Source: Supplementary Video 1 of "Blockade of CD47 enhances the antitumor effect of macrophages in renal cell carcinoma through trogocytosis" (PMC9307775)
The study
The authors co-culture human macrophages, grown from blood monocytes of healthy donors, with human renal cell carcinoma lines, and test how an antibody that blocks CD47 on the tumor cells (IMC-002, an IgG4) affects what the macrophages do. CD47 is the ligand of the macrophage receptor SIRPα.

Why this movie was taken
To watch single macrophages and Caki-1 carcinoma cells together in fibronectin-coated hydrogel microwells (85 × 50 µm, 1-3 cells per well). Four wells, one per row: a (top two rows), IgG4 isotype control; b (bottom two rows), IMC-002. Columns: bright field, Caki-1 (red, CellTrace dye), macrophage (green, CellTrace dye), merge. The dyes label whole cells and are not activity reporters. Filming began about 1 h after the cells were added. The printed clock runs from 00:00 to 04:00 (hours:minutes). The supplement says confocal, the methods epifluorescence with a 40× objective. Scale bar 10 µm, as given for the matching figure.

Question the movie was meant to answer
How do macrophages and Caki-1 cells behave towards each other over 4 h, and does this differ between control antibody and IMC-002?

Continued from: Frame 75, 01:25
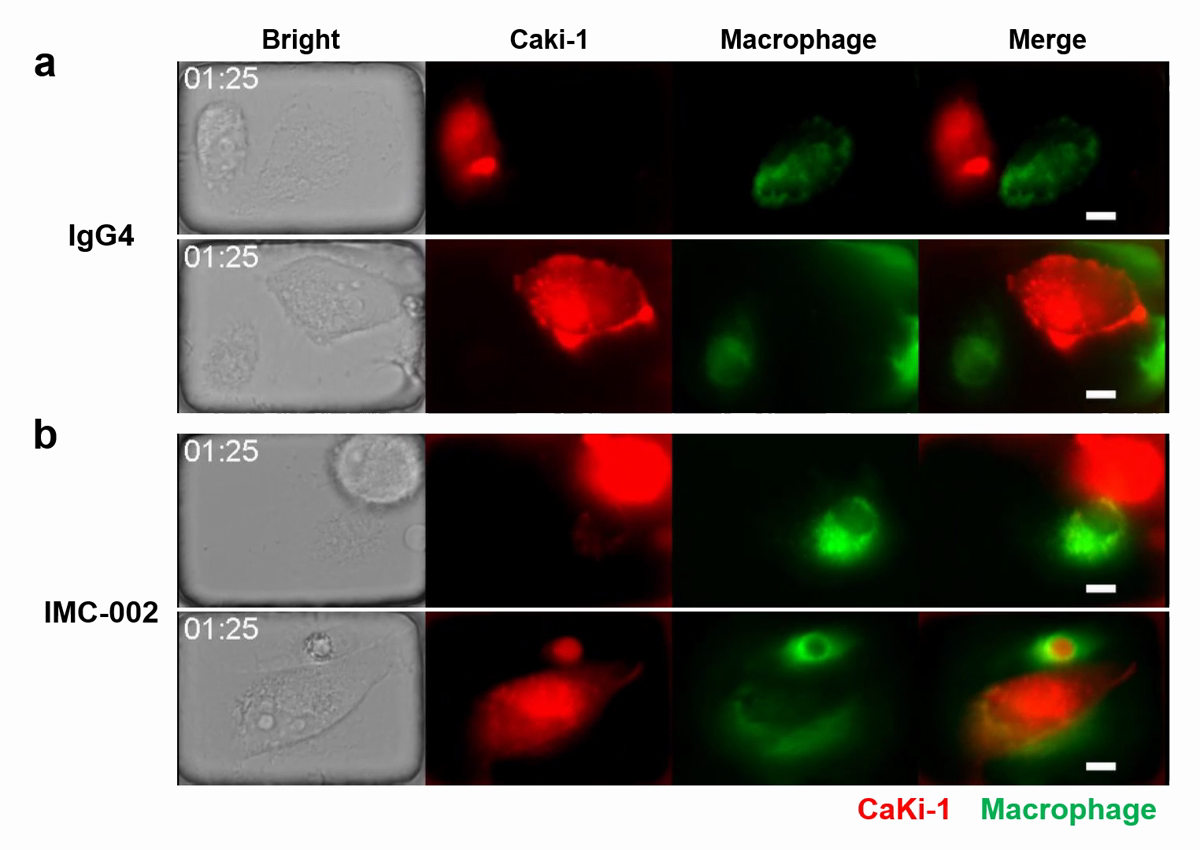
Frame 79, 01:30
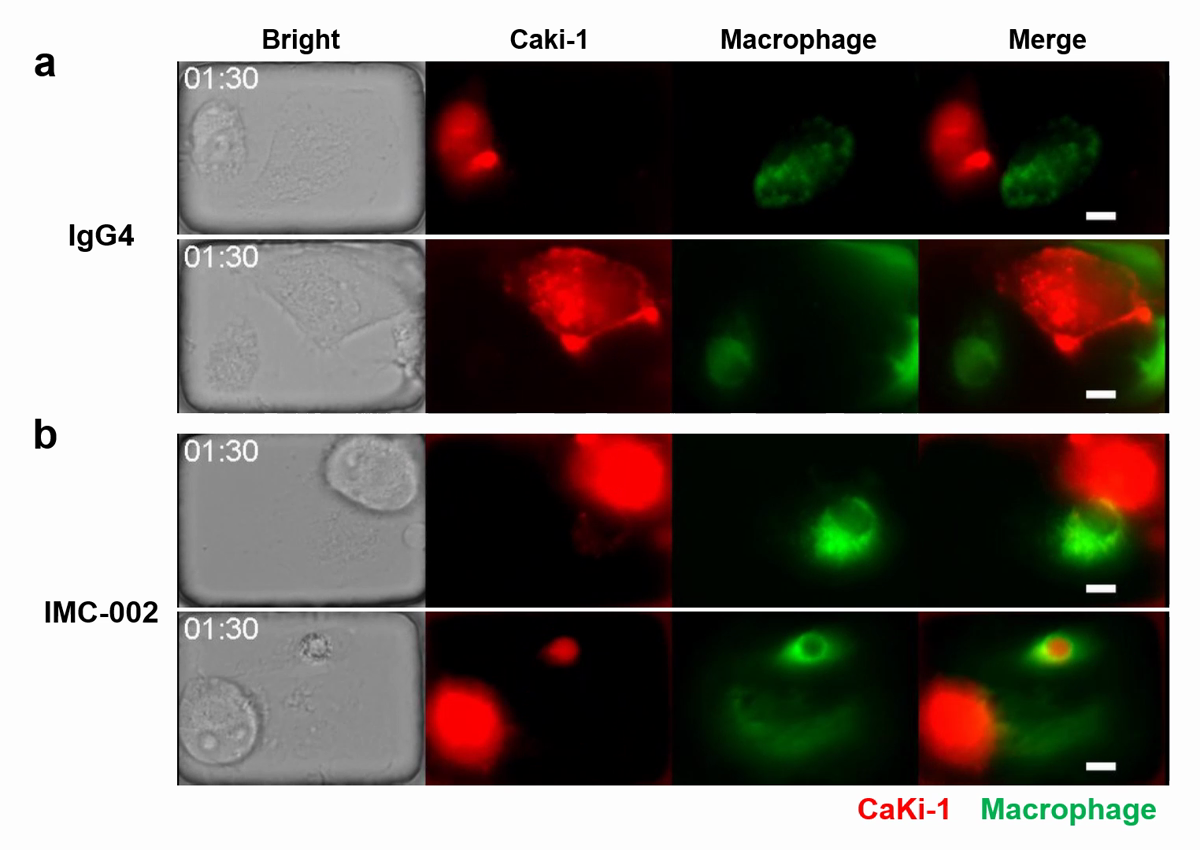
The large Caki-1 cell in the second IMC-002 well abruptly abandons its spread shape and pulls into a ball at the well's side, away from the macrophage. Completing this within 5 min implies adhesion release and strong cortical contraction. The macrophage's broad, faint dye stays where the tumor cell had lain, and a granular patch is now exposed there, so their overlap was stacking, not uptake. The ringed cargo also stays behind, showing that it is separate from the escaping cell and supporting its retention by the macrophage.

In the first IMC-002 well, the rounded Caki-1 cell loses its spherical outline and bulges to one side, probably beginning to respread. With no division seen, this weakens mitosis and favours reversible detachment. Faint Caki-1 dye remains over the macrophage.

Among controls, one Caki-1 sheet draws the edge between its anchors into a concave arc, again suggesting tension. Neither macrophage forms a cup.

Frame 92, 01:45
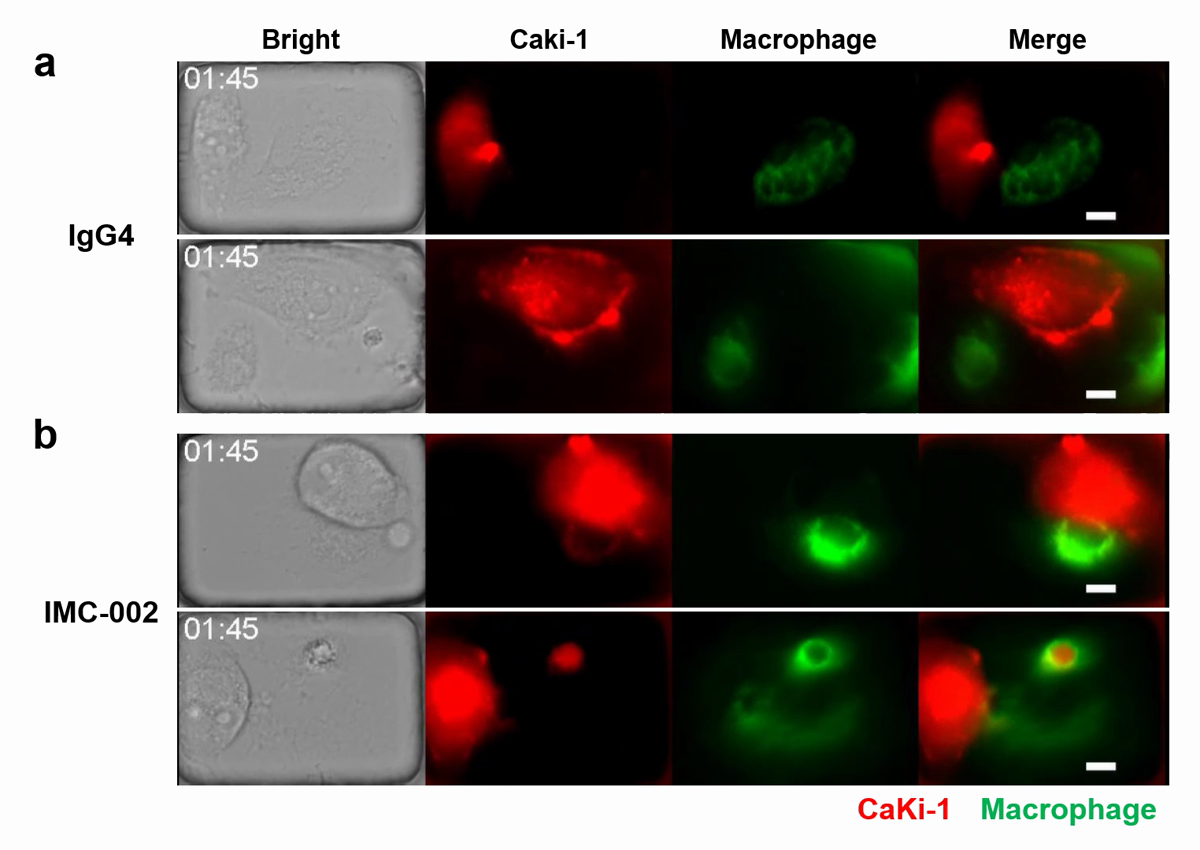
The rounded tumor cell in the first IMC-002 well presses onto the macrophage it had never fully left. From 01:30 to 01:45 the Caki-1 cell becomes egg-shaped and slides about 9 µm out of its corner, over the macrophage's near side. Its failure to divide and its renewed movement further favour reversible detachment over mitosis. The macrophage's body gives way by a few micrometers in the same direction and its dye condenses into a crescent beneath the tumor cell; compression, with cytoplasm packed around a nucleus, explains this more simply than an early cup. From 01:40 a thin process of the macrophage is visible along the tumor cell's flank. The faint Caki-1 arc follows the macrophage's crescent, as retained membrane would, though glow from the tumor cell contributes.

In the second IMC-002 well, the balled Caki-1 cell starts to flatten against the wall and puts out short projections, so its rounding also looks reversible. The ring keeps its cargo.

In the second control, the Caki-1 cell slides its far anchor inward while extending toward the macrophage, consistent with protrusion coupled to rear release. In the first, the Caki-1 cell elongates along the wall, and the macrophage holds its lamella toward it. Neither control macrophage forms a cup.

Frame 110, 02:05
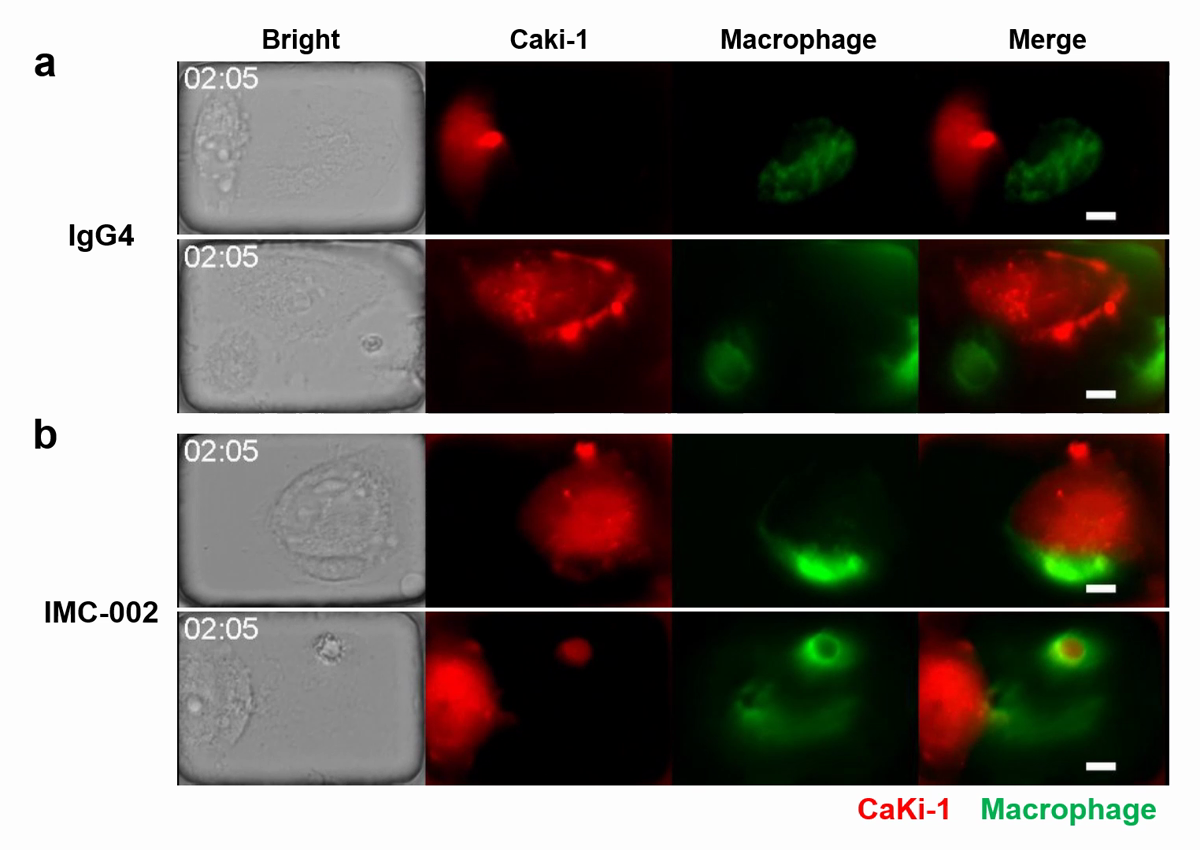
The spreading tumor cell in the first IMC-002 well pushes the macrophage aside and stretches it. From 01:45 to 02:05 the macrophage's body shifts about 8 µm, in the same direction as the tumor cell, and flattens into a crescent at the Caki-1 cell's base. Its thin arm along the tumor cell's flank lengthens, yet the arm's tip stays almost where it was. That is how a margin left attached would stretch as the body is displaced; an actin-driven phagocytic cup, which lifting the CD47-SIRPα brake would favour, should advance at its tip. The arm covers only part of the rim, so uptake is not shown.

The Caki-1 cell is meanwhile respreading: its smooth, refractile outline flattens and its dye dims, probably because the cell is thinner and not because dye is lost. That confirms its rounding was reversible. The macrophage's dim oval, probably its nucleus, is now a lens pressed under the contact, and the faint Caki-1 signal still outlines it.

In the second IMC-002 well, the Caki-1 cell slowly flattens at the wall; the ring keeps its cargo. Neither control macrophage forms a cup: one begins to draw back its facing lamella across a gap, the other lies beside a Caki-1 sheet that only reshapes its edges.

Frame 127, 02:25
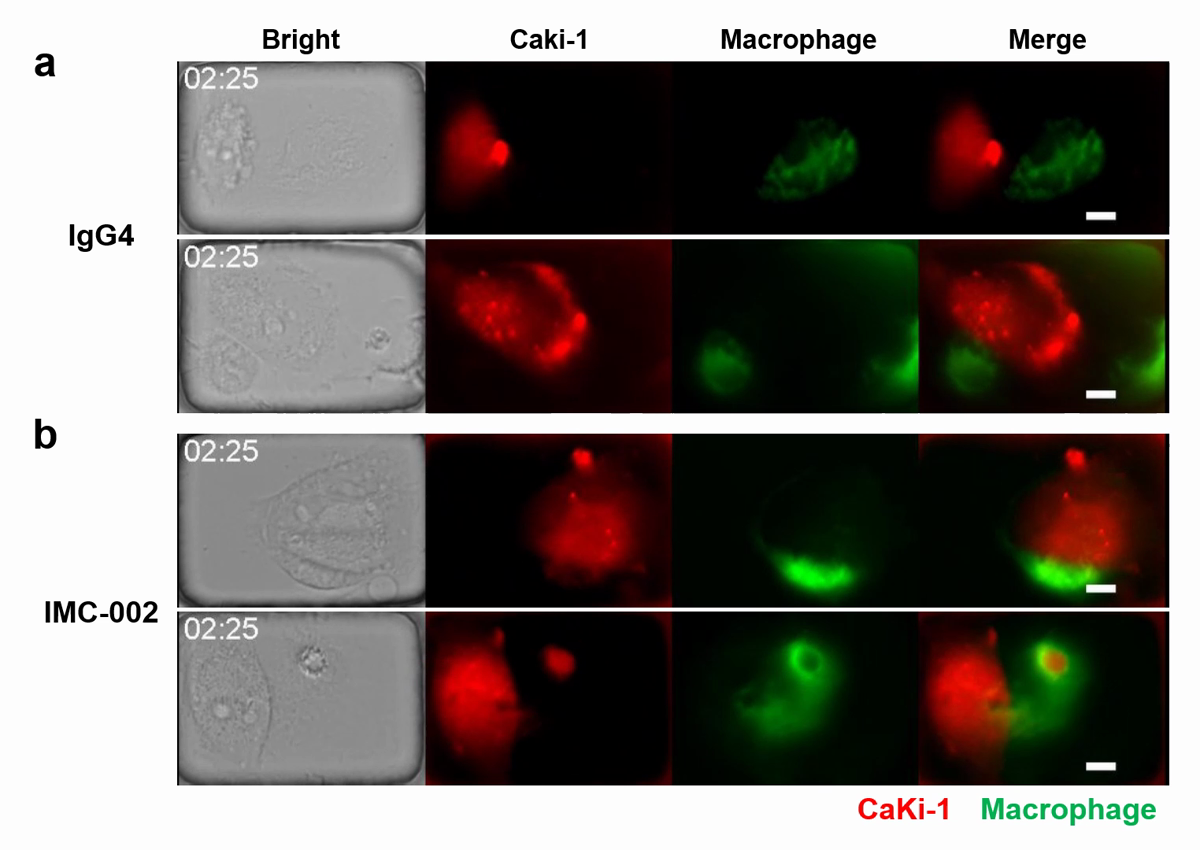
The first IMC-002 macrophage gains no firmer hold on the tumor cell. Its dye-rich body, displaced another 5 µm, stays a crescent at the Caki-1 cell's base, while the arm thins into a faint arc along the tumor cell's flank and a thin bright-field margin lies outside the Caki-1 dye. The arm's tip advances a few micrometers at most, so a margin stretched or flattened by the spreading tumor cell fits better than an advancing cup; the ring is not closed.

In the second IMC-002 well, the macrophage gathers its diffuse cytoplasm toward the ringed cargo. By 02:25 a continuous band of dye joins ring and cell body, and the cargo moves with them and looks less round. This strengthens the case that the phagosome belongs to this macrophage, though digestion is not shown. The respreading Caki-1 cell meets its edge again.

In the second control, the Caki-1 cell snaps in its far corner by 02:10, then spreads against its macrophage along a straight, close border, yet no cup forms and no tumor dye appears in the macrophage. Another macrophage-dyed body at the far wall extends thin processes that do not reach the tumor cell. In the first control, the macrophage withdraws its facing edge about 3 µm while the tumor cell scarcely changes.

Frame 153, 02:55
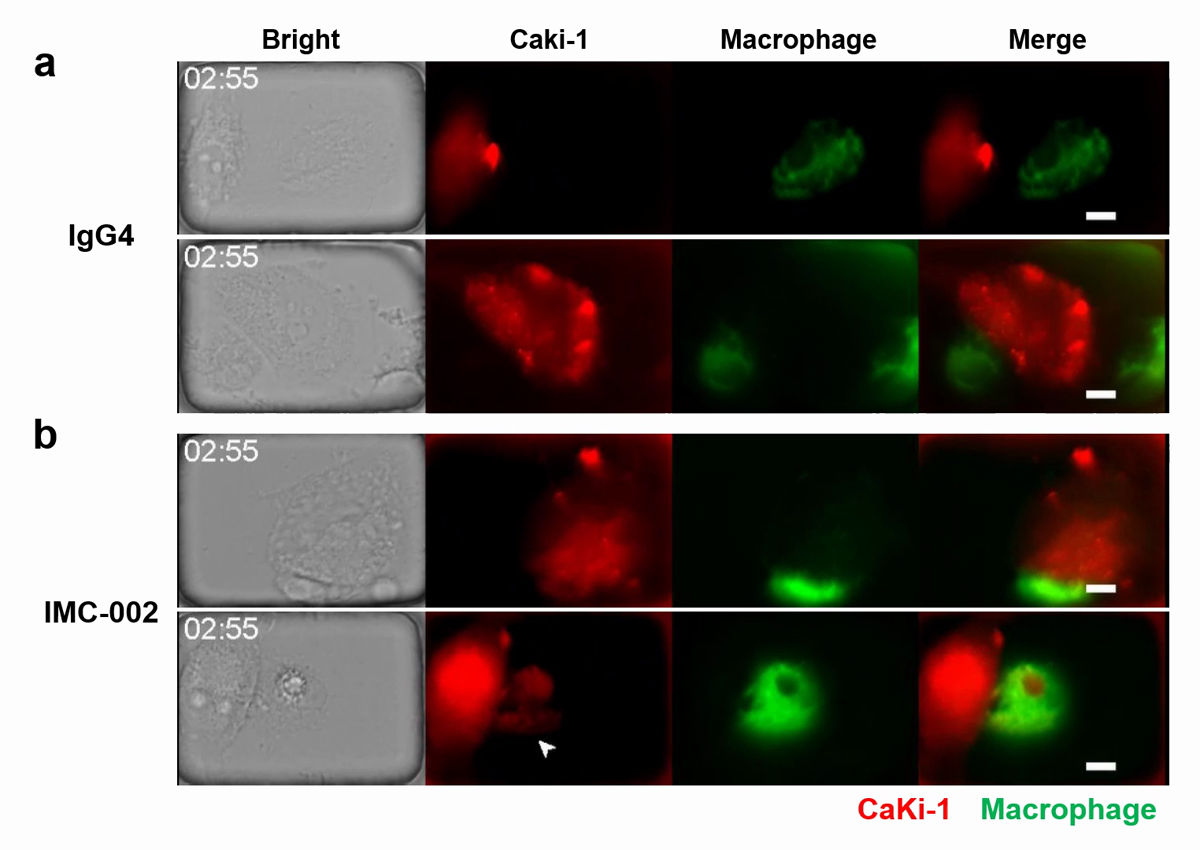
The second IMC-002 macrophage pulls itself together around its phagosome: by 02:40 its diffuse cytoplasm has contracted into a compact, dye-dense body, with the cargo now sitting in a hole inside it, which strongly supports internalization. From 02:30 faint Caki-1 dye also appears in the macrophage's body, continuous with a short tumor-cell process; it is clear by 02:40 (the authors' arrowhead) and a broader patch below the cargo by 02:55. It begins while the cargo's own dye is steady, so the tumor cell is its likelier first source, by nibbled membrane (trogocytosis) or an overlapping process. Bleed-through is unlikely, because the macrophage's far side carries almost none. After 02:45 the cargo dims by about a quarter, so dye released from it could add. The Caki-1 cell itself pulls back toward the wall, intact.

In the first IMC-002 well, the macrophage's faint arm is lost by about 02:40 and its body flattens at the wall while the Caki-1 cell spreads, as expected for a stretched margin and not a cup.

Among controls, one macrophage withdraws its facing edge further and its Caki-1 cell slips slightly along the wall; the other Caki-1 cell only reshapes its margins while still pressed against a passive macrophage.

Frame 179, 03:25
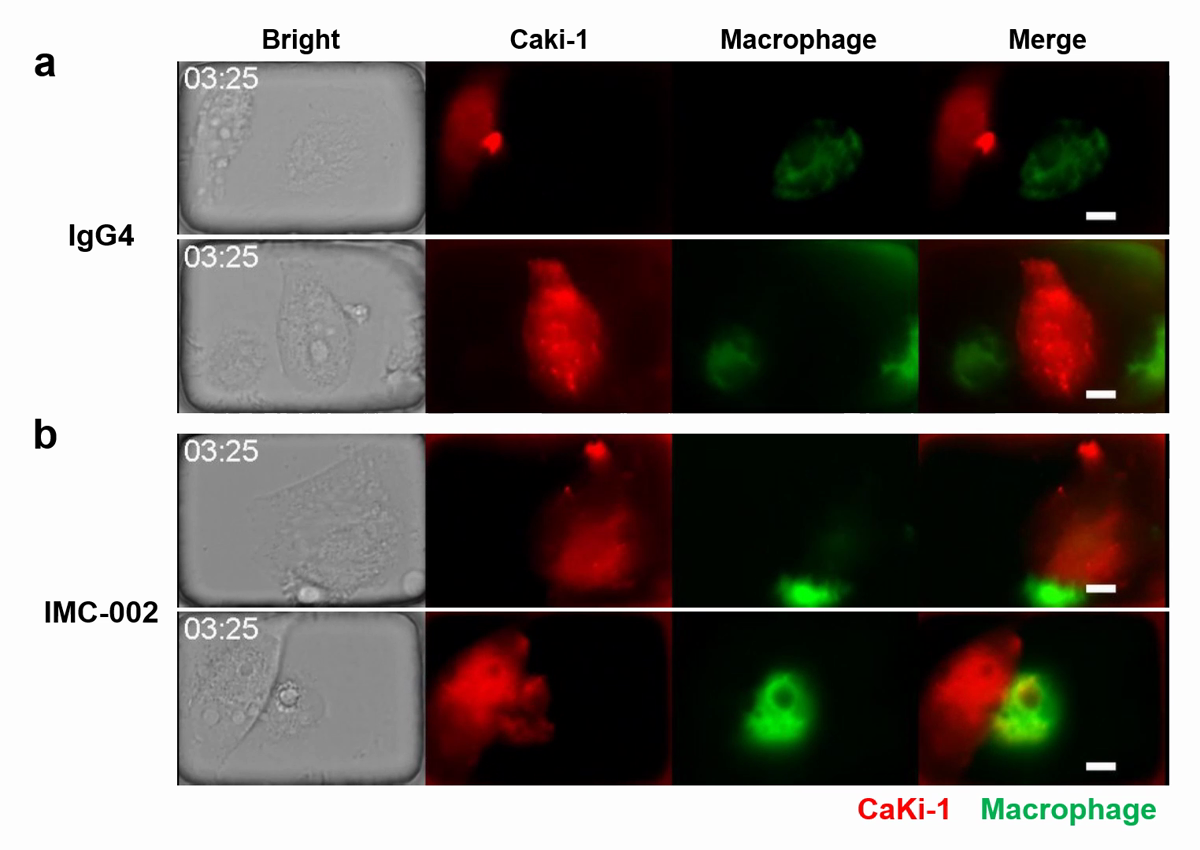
The second IMC-002 macrophage keeps its Caki-1 signal as the tumor cell contracts, while its phagosome loses dye. By 03:00 the Caki-1 cell pulls toward the wall, leaving a gap of about 3 µm in the dyes; small granular bodies still bridge it in bright field, so the cells have not fully separated. The signal stays in the macrophage, which argues against a simple overlapping process and fits retained membrane (trogocytosis). By 03:05 Caki-1 dye within the cargo's hole has fallen to roughly two-thirds of its 02:55 level and below that of the cytoplasm at the hole's tumor-facing rim. Digestion with release of dye into the cytoplasm could do this; a shift of the cargo or of focus is possible, as the refractile body remains. From 03:10 the Caki-1 cell respreads into a broad sheet that meets the macrophage again.

In the first IMC-002 well, the macrophage's crescent shortens from 03:20 into a knobbly clump at the wall that turns refractile by 03:25, perhaps detaching or dying, while the Caki-1 cell stays broadly spread over a faint haze of macrophage dye.

In the second control, the Caki-1 cell contracts into an elongated body after 03:15, abandoning its macrophage. The other narrows along its wall. Neither control macrophage pursues.

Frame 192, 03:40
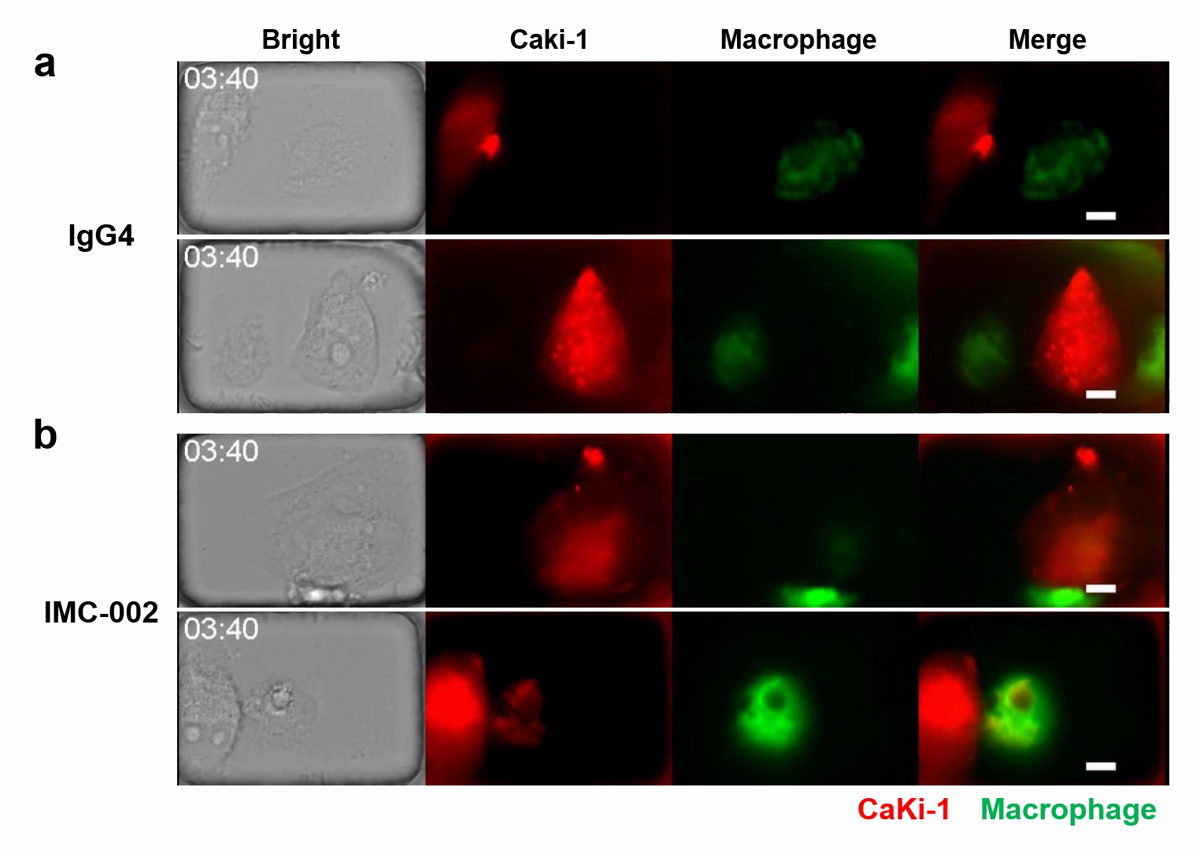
The second IMC-002 macrophage again keeps its Caki-1 signal as the tumor cell contracts. Between 03:25 and 03:30 the Caki-1 cell drops its broad sheet and pulls into a compact, brighter body at the wall, reopening a gap of 2-3 µm in the Caki-1 dye, still spanned by small granular bodies in bright field. The patch left in the macrophage lies mostly on its tumor-facing side and does not mirror its full dye distribution. That weakens bleed-through and fits membrane nibbled from the neighbor, although dye from the phagosome could spread similarly: the brightest Caki-1 signal now lies beside the cargo's hole, which itself stays dim without further loss. The tumor cell survives contact, partly by contractility and adhesion release.

In the first IMC-002 well, the macrophage becomes a small, brightly refractile clump against the wall by 03:30, with no cup. A healthy spread macrophage would not look like this; detachment, compression or death could explain it. The Caki-1 cell draws in its outer lamella, and a faint patch of macrophage dye lies over it, perhaps fragments left by the macrophage.

In the second control, the Caki-1 cell shifts farther from its macrophage, tapering to a point by 03:40. The first pair barely changes.

